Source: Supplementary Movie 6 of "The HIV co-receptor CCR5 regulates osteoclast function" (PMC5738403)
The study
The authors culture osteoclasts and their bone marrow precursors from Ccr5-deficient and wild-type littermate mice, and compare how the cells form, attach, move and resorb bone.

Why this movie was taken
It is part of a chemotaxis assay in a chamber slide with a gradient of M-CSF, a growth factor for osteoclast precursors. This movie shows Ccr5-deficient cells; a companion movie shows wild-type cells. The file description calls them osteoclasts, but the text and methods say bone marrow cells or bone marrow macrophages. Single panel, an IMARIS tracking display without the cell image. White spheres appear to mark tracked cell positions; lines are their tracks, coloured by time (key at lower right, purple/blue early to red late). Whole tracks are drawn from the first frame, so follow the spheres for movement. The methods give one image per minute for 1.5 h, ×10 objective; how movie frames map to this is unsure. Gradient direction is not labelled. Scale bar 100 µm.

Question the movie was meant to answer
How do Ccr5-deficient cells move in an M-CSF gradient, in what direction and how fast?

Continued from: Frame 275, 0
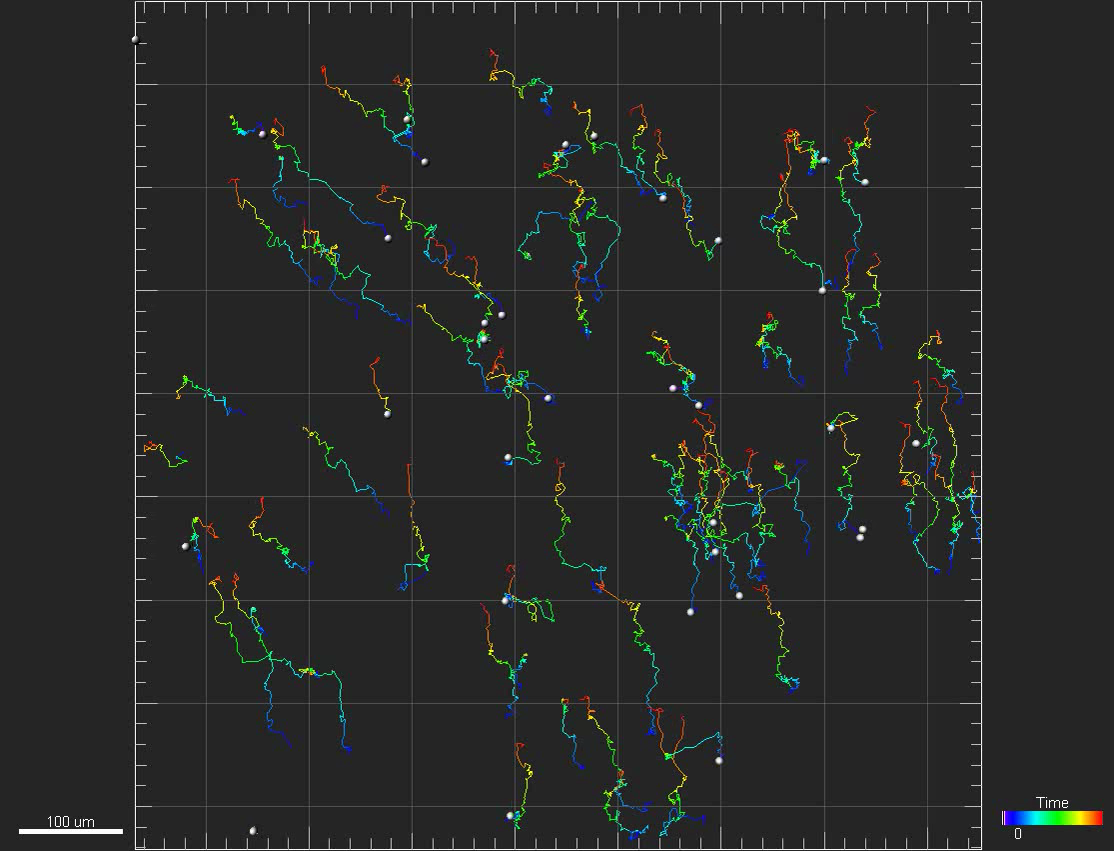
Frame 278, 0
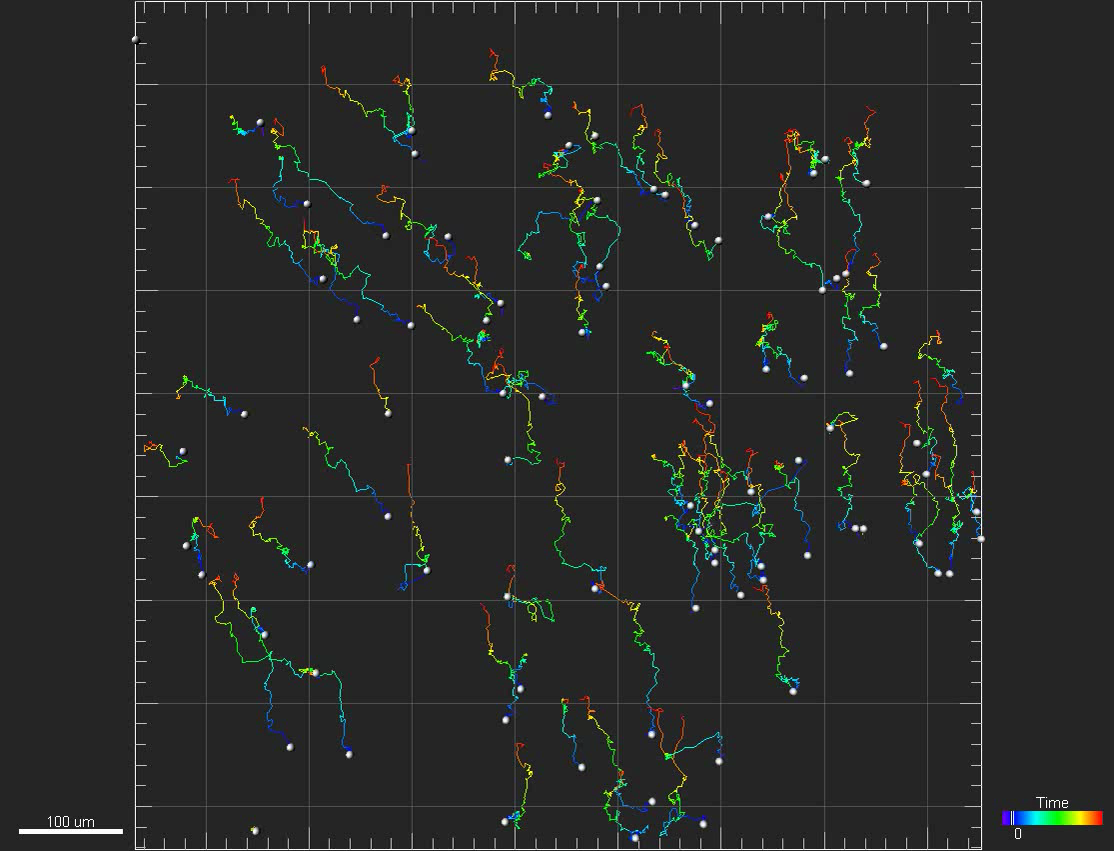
The Ccr5-deficient cells are back in their earliest tracked phase as the movie replays, and this stretch was not shown before: the key's cursor jumps from zero to nearly 9%, about 9 minutes, whereas the movie first opened at about 11%. Movement here is modest and poorly steered. Of about 32 positions that can be matched across the jump, most shift only a few micrometres. About eight move 10–16 µm, but in different directions: two just ahead of the crowded group slide sideways, a couple elsewhere advance, and others back up or slide the opposite way. This fits fronts that still compete, probably before c-Fms signalling stabilises one. Several almost motionless cells sit at the base of paths coded for later times, supporting delayed departure.

The number of marked cells more than doubles, from 33 to over 80. The new positions mostly lie on early-coded paths, so they are tracking starts or resumptions, not arrivals or divisions. Matches across a 9-minute gap are less certain, and the intermediate positions are not displayed.

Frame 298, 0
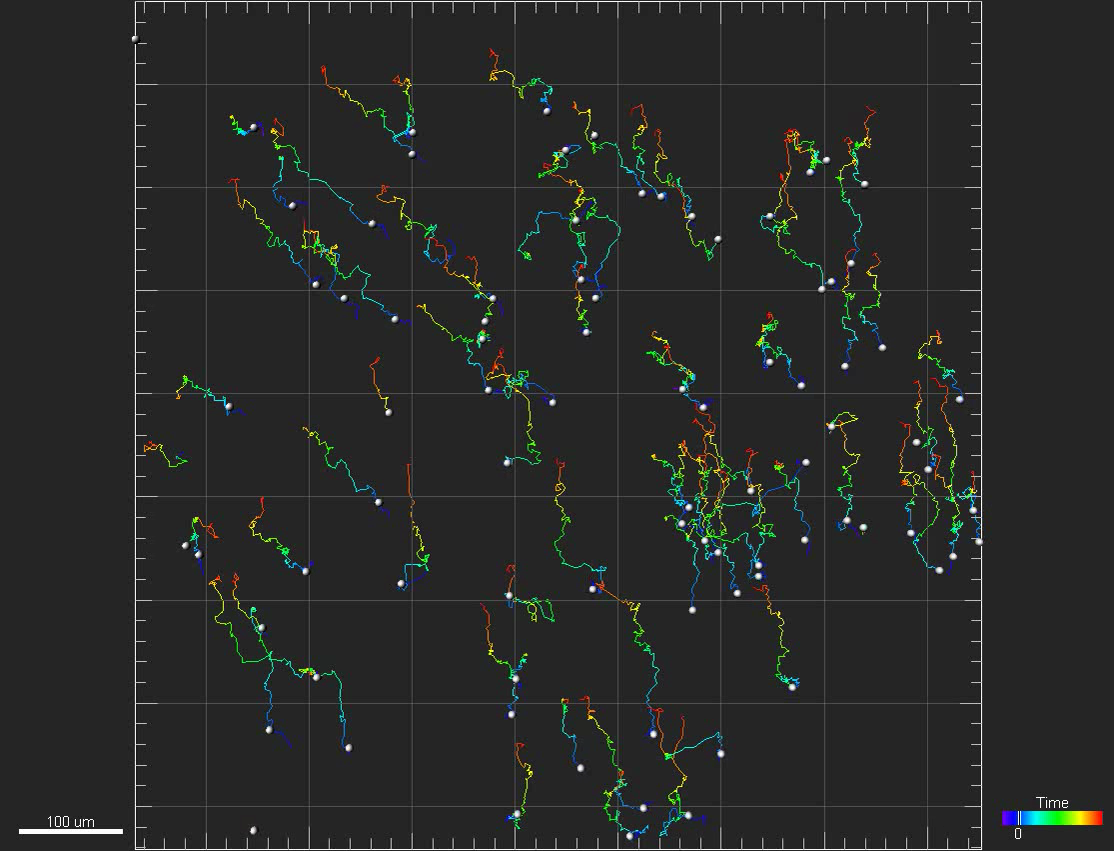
The Ccr5-deficient cells step mainly sideways, and the group gains little ground: over about 8 minutes the typical cell shifts about 6 µm, on average about 4 µm toward one side but only 2 µm along the eventual shared heading. Where paths run diagonally, about half the cells make longer sideways or oblique gains of 12–24 µm, while about half of the crowded group shifts less than 7 µm. Probably c-Fms signalling stabilises a Rac-driven front sooner in some cells, through local differences in cue or adhesion. A weak cross-flow acting on loosely attached cells could also tilt these steps, although parked neighbours and a lower-field cell sliding about 12 µm the opposite way argue against it as the sole cause. Steering still fails in places: two of the largest shifts, about 28 µm each, run diagonally backward.

Near the field edge, one cell advances about 17 µm while its adjacent neighbour barely moves. Another pair opens from about 8 to 16 µm because only one partner leaves, so departure looks like an individual decision, and contact repulsion isn't required.

Only the first few minutes here precede the movie's original opening; the rest repeats it exactly, so it adds no independent support.

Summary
These Ccr5-deficient cells, probably marrow macrophages, migrate as individuals on a biased walk. In macrophages generally, M-CSF activates c-Fms, PI3K and Rho-family GTPases, and Rac drives protrusion [PMC3261183]; none of these molecules is visible here.

The movie opens about 11% along the time key, with cells already moving. Steps are then uneven and mostly sideways, with no group gain until about 17%. A forward bias follows, but it comes in waves: near-stalls at about 40–50%, 60%, 80% and after 94% alternate with advances, the fastest at about 90–94%. From 11% to 91% the median cell gains about 70 µm net, a quarter gain more than 90 µm, and eight of 80 stay within about 5 µm of home. One isolated cell leaves only at about 77%. The last clock-0 frames replay the record; they first show the key from zero to 10%, which the opening omitted, then repeat the opening.

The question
Partly answered. The label changes to 1 at 56% of the key; if it counts hours, the key spans about 107 minutes at one image per minute. Moving Ccr5-deficient cells then travel about 2.7 µm/min along their zigzag paths but only about 0.9 µm/min net, toward one side of the field. In the wild-type companion, measured the same way, path speed is similar (about 2.6 µm/min) but paths are straighter (net/path 0.48 against 0.34), net speed is higher (about 1.2 µm/min), and the share of the path spent on the heading is larger (0.46 against 0.31). This suggests weaker steering rather than a slower motor without CCR5. With one field per genotype it is only suggestive: gradient, flow or cell density may differ between fields, and cells in one field are not independent replicates. Parked cells rule out large drift, but not flow pushing loosely attached cells. Wild-type marrow macrophages do chemotax toward M-CSF in other work [PMC3562318], but attraction is unproven here because the gradient's direction is unlabelled.

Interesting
First, the Ccr5-deficient cells surge and stall together. Mean forward speed swings between about 0 and 2 µm/min, in step across three parts of the field, while parked cells hold still; the wild-type field shows no clear waves. I am confident of the timing, not the cause: flow acting on loosely attached cells, a fluctuating cue or a shared secreted signal could all do it, and it may lower the apparent steering. Repeat in several fields with beads and a fluorescent gradient tracer.

Second, cells switch between parked and motile states at different times. The isolated cell waits until about 77%, then advances about 44 µm by 91%, whereas eight cells travel early and barely move after 62%. Adhesion or polarity thresholds may gate movement separately from steering. The timing is clear, the cause is not; image adhesions and Rac activity together, and compare waiting times with wild type.

Third, headings differ by region, tilting about 40° from the common axis along the diagonal paths but only about 11° at the opposite edge. The gradient may be distorted, or flow may contribute. The pattern is clear and its cause uncertain; map the gradient and test uniform M-CSF.

